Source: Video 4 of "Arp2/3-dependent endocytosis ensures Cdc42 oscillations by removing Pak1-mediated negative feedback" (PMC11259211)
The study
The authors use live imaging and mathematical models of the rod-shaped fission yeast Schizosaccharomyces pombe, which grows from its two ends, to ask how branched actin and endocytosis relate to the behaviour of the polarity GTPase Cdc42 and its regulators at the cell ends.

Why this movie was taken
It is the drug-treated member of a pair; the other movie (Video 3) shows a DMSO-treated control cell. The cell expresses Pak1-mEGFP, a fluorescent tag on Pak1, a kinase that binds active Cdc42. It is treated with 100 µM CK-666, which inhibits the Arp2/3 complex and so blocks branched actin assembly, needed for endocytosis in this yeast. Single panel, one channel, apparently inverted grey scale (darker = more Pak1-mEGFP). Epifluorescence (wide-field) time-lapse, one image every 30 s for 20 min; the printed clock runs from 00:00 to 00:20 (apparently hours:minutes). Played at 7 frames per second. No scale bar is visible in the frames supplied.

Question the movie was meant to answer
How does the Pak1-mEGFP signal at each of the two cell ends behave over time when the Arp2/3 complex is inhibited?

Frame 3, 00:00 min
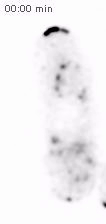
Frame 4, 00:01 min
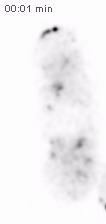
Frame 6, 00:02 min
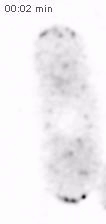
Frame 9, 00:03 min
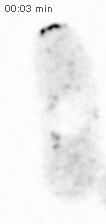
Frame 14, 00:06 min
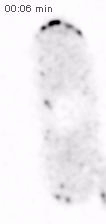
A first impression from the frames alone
Large Pak1 patches still vanish within one or two 30 s images despite Arp2/3 inhibition. Seen: the long band of frame 3 is mostly gone in frame 4. The dense band of frame 31 is split into small foci by frame 33 (next time point). The flank band of frame 38 is a faint remnant in frame 39. Established: CK-666 blocks branched actin, which this yeast needs for endocytosis. Inference: if endocytosis were the main way Pak1 leaves the tip, patches should linger. Some fast exit seems independent of Arp2/3, for example unbinding after GAP-driven Cdc42 inactivation, lateral dispersal or loss of scaffold. Endocytosis might then set how long the slow dominance lasts rather than how fast a patch falls. Incomplete drug action and focus drift are the main alternatives.

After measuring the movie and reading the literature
Pak1 caps can still fade fast without Arp2/3
In one fission yeast cell given a drug that blocks branched actin, the visible signal of the kinase Pak1 at its main end more than halved within 30 seconds in 2 of 36 measurable steps, but other cell ends in the picture dimmed at the same moments, so this movie alone cannot show that Pak1 really left the membrane.

Pak1 is recruited to fission yeast tips by active Cdc42, and the source paper argues that branched-actin endocytosis helps remove it. The reader saw large Pak1 patches disappear between 30 s images under CK-666 and inferred an exit independent of Arp2/3.

What the claim needs cannot be run here: a Pak1 z-stack every few seconds with an actin marker in the same cell. The coincidence control that can be run goes partly against it. All 5 robust falls in this movie come with a fall of the neighbouring cell's tip, and 3 of the 5 with a fall of the opposite tip. In the DMSO movie the opposite tip did not halve in any of 4 falls. The association is suggestive, not firm: p = 0.003 or 0.068 depending on the steps admitted.

The observation itself is partly right. The upper tip fell to 0.35 between frames 3 and 4 and to 0.30 between 38 and 39, robust to five thresholds: 2 of 36 eligible steps. The third example, 31 to 33, kept 0.69 and only broke into foci. The main dominance fades over about four and a half minutes. Halvings also occur in 4 of 79 control steps, so they are not peculiar to the drug.

Mid-cell signal was steady in both robust upper-tip steps, so uniform dimming is not enough. But thresholded cell area jumps between frames, the matching montages are clarified and denoised wide-field images, and the paper's plotted CK-666 trace never drops more than about 31% in 30 s. Lost tip signal did not show up elsewhere in the cell.

The better evidence is in the paper. FRAP half-lives read from Fig. 4G are about 15.5 s in CK-666 and 11.5 s in DMSO. If these reflect detachment, about 26% would remain after 30 s without arrival, near the 30-35% seen. In a myo1-deletion cell, Fig. 7G shows Pak1 roughly halving twice within 30 s while the other end stays low. Both support fast loss with endocytosis impaired; neither shows its cause, and residual endocytosis is possible.

Fluctuation per step is lower in the drug in absolute units, as the paper reports, and higher relative to mean signal in this one pair of cells.

Reviewers had raised persistent oscillation and other removal mechanisms, and tip Cdc42 turnover is already known to be little altered by blocking endocytosis or actin (PMC4383620). The finding is a confounded illustration, in one cell, of exchange the paper already measured.

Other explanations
1. Focus, illumination or display processing. For: neighbour's tip falls in 5 of 5 robust steps and the other tip in 3 of 5; whole-cell signal falls 9-20% in three of them; unstable thresholded area; wide field; the matching Fig. S5 montages are stated to be clarified and denoised. Against: falls are unequal between tips (0.35 vs 0.04; 0.30 vs 0.54), the other tip did not fall in 8-9 or 24-25, mid-cell is steady in 3-4 and 38-39, overall step correlation between tips is weak (rho 0.28, p = 0.08), and the eligible-step test is not significant (p = 0.068). About 35% as main cause.

2. Incomplete Arp2/3 block. For: no actin marker in this cell; no CK-666 treatment time found in the Methods passage (30 min is attached to LatA). Against: slower FRAP and smaller fluctuations at group level. Cannot be tested here; about 15%, and may act together with other causes.

3. Lateral spread along the cortex. For: band moves to the flank (frames 35-38) and splits into foci (33). Against: the whole tip-region signal falls; the paper's half-tip FRAP argues against lateral supply. About 10% for 3-4 and 38-39; likely part of 31-33.

4. Cdc42 inactivation or Scd1 loss as trigger of unbinding: compatible with the main explanation, untested.

Figures are not exclusive.

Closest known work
PMC11259211 (source, opened): nearest. FRAP of Pak1-mEGFP under CK-666 gives about 15 s half-life, and Fig. 7G plots rapid Pak1 falls in a myo1-deletion cell. Same protein, same drug for FRAP; differs in being steady-state exchange, or another way of impairing endocytosis.

PMC4383620 (opened, passages; PLoS Biol 2015): tip Cdc42 FRAP half-time 4.6 s, little changed by end4 deletion, short LatA, or LatA plus GDI loss; zones form and disappear under long LatA. Same idea, for Cdc42 rather than Pak1.

PMC5106388 (opened, passages; Curr Biol 2016): LatA disperses the Cdc42 module through Sty1 stress signalling, a caution for actin drugs; the source's Fig. S1 legend says CK-666 alone gives no stress response (image not opened).

PMC7464287, PMC7409549, PMC5386590: abstracts only, not the same measurement.

Left as new: only an explicit measurement of net Pak1 patch-loss rate under Arp2/3 inhibition, which this movie cannot supply. Not found in six searches.

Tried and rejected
- Repeated frames: do not create the drops.
- Bleaching: upper tip reaches its maximum at 13 min, after early losses.
- Uniform dimming: not enough for 3-4 and 38-39 (mid-cell 0.99, 0.98); possible for 6-7 and 24-25 (0.85, 0.84).
- Threshold choice: 41-42 (upper) and 30-31 (lower) dropped as not robust to it.
- Strong coincidence p value (0.003) not relied on: it includes a step from an almost empty tip, and becomes 0.068 with eligible steps.
- Transfer of tip signal to the rest of the cell: not seen in the cited steps; overall rho -0.23, p = 0.15 (Video 4) and -0.39, p = 0.012 (Video 3), which contrast-changing processing could also cause.
- First segmentation of Video 3 failed in several frames because of the clock; replaced by fixed regions.
- Gain 3 view uninformative.

